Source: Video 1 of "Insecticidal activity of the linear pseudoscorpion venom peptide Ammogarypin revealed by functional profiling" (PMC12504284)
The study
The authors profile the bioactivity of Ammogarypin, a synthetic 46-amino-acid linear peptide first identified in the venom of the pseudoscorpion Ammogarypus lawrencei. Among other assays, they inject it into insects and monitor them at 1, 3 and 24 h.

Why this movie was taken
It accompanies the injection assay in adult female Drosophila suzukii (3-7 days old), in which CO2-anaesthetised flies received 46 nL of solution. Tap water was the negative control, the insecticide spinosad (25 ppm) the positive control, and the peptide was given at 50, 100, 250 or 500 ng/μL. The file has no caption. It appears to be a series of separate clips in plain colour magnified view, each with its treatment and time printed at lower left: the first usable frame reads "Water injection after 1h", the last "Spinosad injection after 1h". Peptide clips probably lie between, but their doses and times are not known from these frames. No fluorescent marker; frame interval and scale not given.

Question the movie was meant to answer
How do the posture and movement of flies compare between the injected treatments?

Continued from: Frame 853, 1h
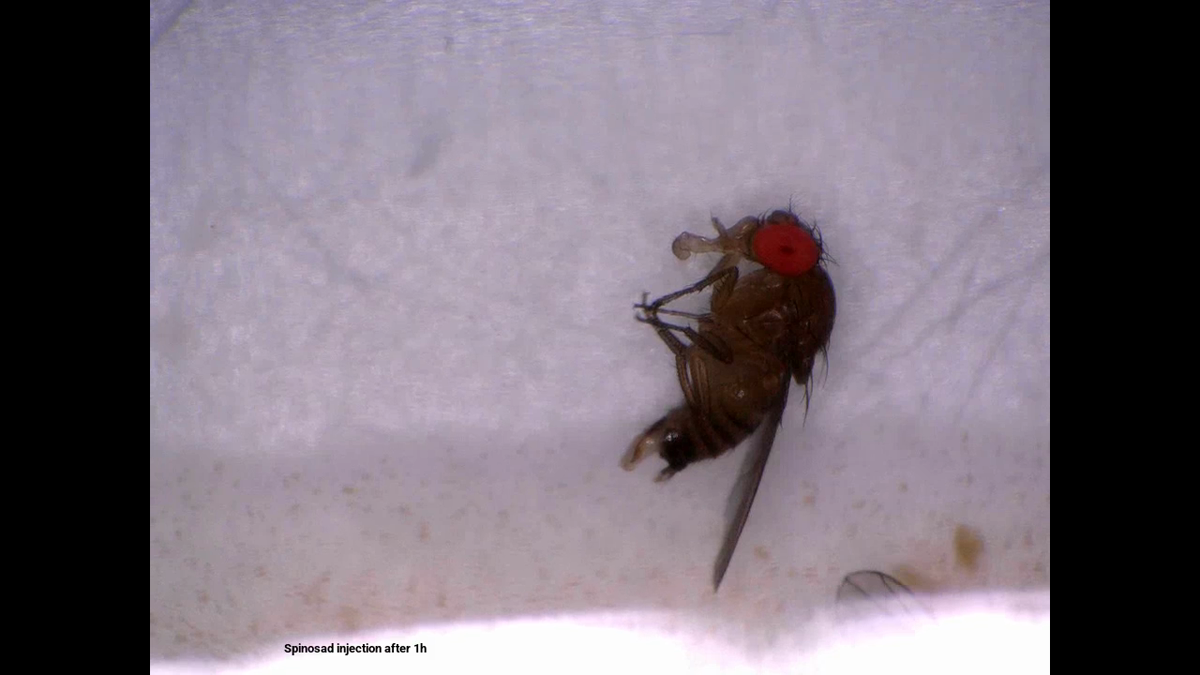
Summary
A fly stands when thoracic motor circuits, guided by leg sensors, keep the leg muscles supporting the body. Compounds injected into the open circulation could disturb nerves or muscles. All clips are labelled 1 h after injection, so they compare treatments rather than show a time course.

In the opening clip, two water-injected females kept an upright stance with folded wings. Neither visibly stepped or groomed, though one moved her abdomen slightly. In the first Ammogarypin clip, a female lay tipped over with bent, unloaded legs; she drew in her proboscis but made no righting attempt. In the second, two more lay tipped over with straighter legs. One of them extended and withdrew her proboscis twice, bent one foreleg and let another creep slowly outward.

In the closing spinosad clip, a female lay on her side with legs drawn in, proboscis extended and abdominal tip protruding, without detectable movement. A neighbouring wing lifted repeatedly, most strongly near the end. Spinosad acts on nicotinic receptors containing the α6 subunit and is generally held to over-excite them, although it reduced cholinergic responses in isolated *Drosophila* neurons (PMC8863376). Late paralysis after over-excitation is plausible. The movie does not reveal the peptide's mechanism.

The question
The movie answers this partly. Posture differs clearly: water-injected flies stand in the first clip, whereas the clearly visible peptide flies in the two middle clips and the spinosad fly in the last clip lie tipped over. The spinosad fly is the most drawn in. Cropped neighbours in the peptide clips cannot be scored, and one with neatly folded wings may have been upright.

Movement separates the treatments poorly. Water flies were also nearly motionless, both peptide clips showed proboscis movement and the second also foreleg movement, and the spinosad clip showed only wing lifts by a mostly hidden neighbour. No coarse limb tremor was evident, but brief twitches could be missed. Few animals, unprinted peptide doses, no touch or righting test and no pre-injection view prevent firm conclusions about paralysis, potency or shared mechanism.

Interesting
First, peptide-injected flies that did not right themselves still moved their proboscises, one of them in two out-and-back cycles, while most of their legs stayed nearly still. Output from the lower brain to the mouthparts may persist when leg control fails, or the peptide may irritate muscle directly. I am confident of the proboscis movement, less of its cause. The slow foreleg creep could be passive settling. Motor-nerve and muscle recordings, with and without nerve cutting, would test this.

Second, the spinosad fly combined folded legs, an extended proboscis and a protruding, probable ovipositor. Broad motor excitation or raised haemolymph pressure could produce this, but so could dying. The posture is clear, its cause uncertain. Continuous filming from injection, comparison with killed flies and nicotinic α6 mutants would help.

Third, the wing beside the spinosad fly lifted sharply at irregular intervals while nearby stains held still. It may reflect residual thoracic motor bursts in a fly at an earlier stage of poisoning. My confidence is high for movement and low for cause, since air could move a loose wing. High-speed whole-body filming in still air, with flight-muscle recording, would test it.

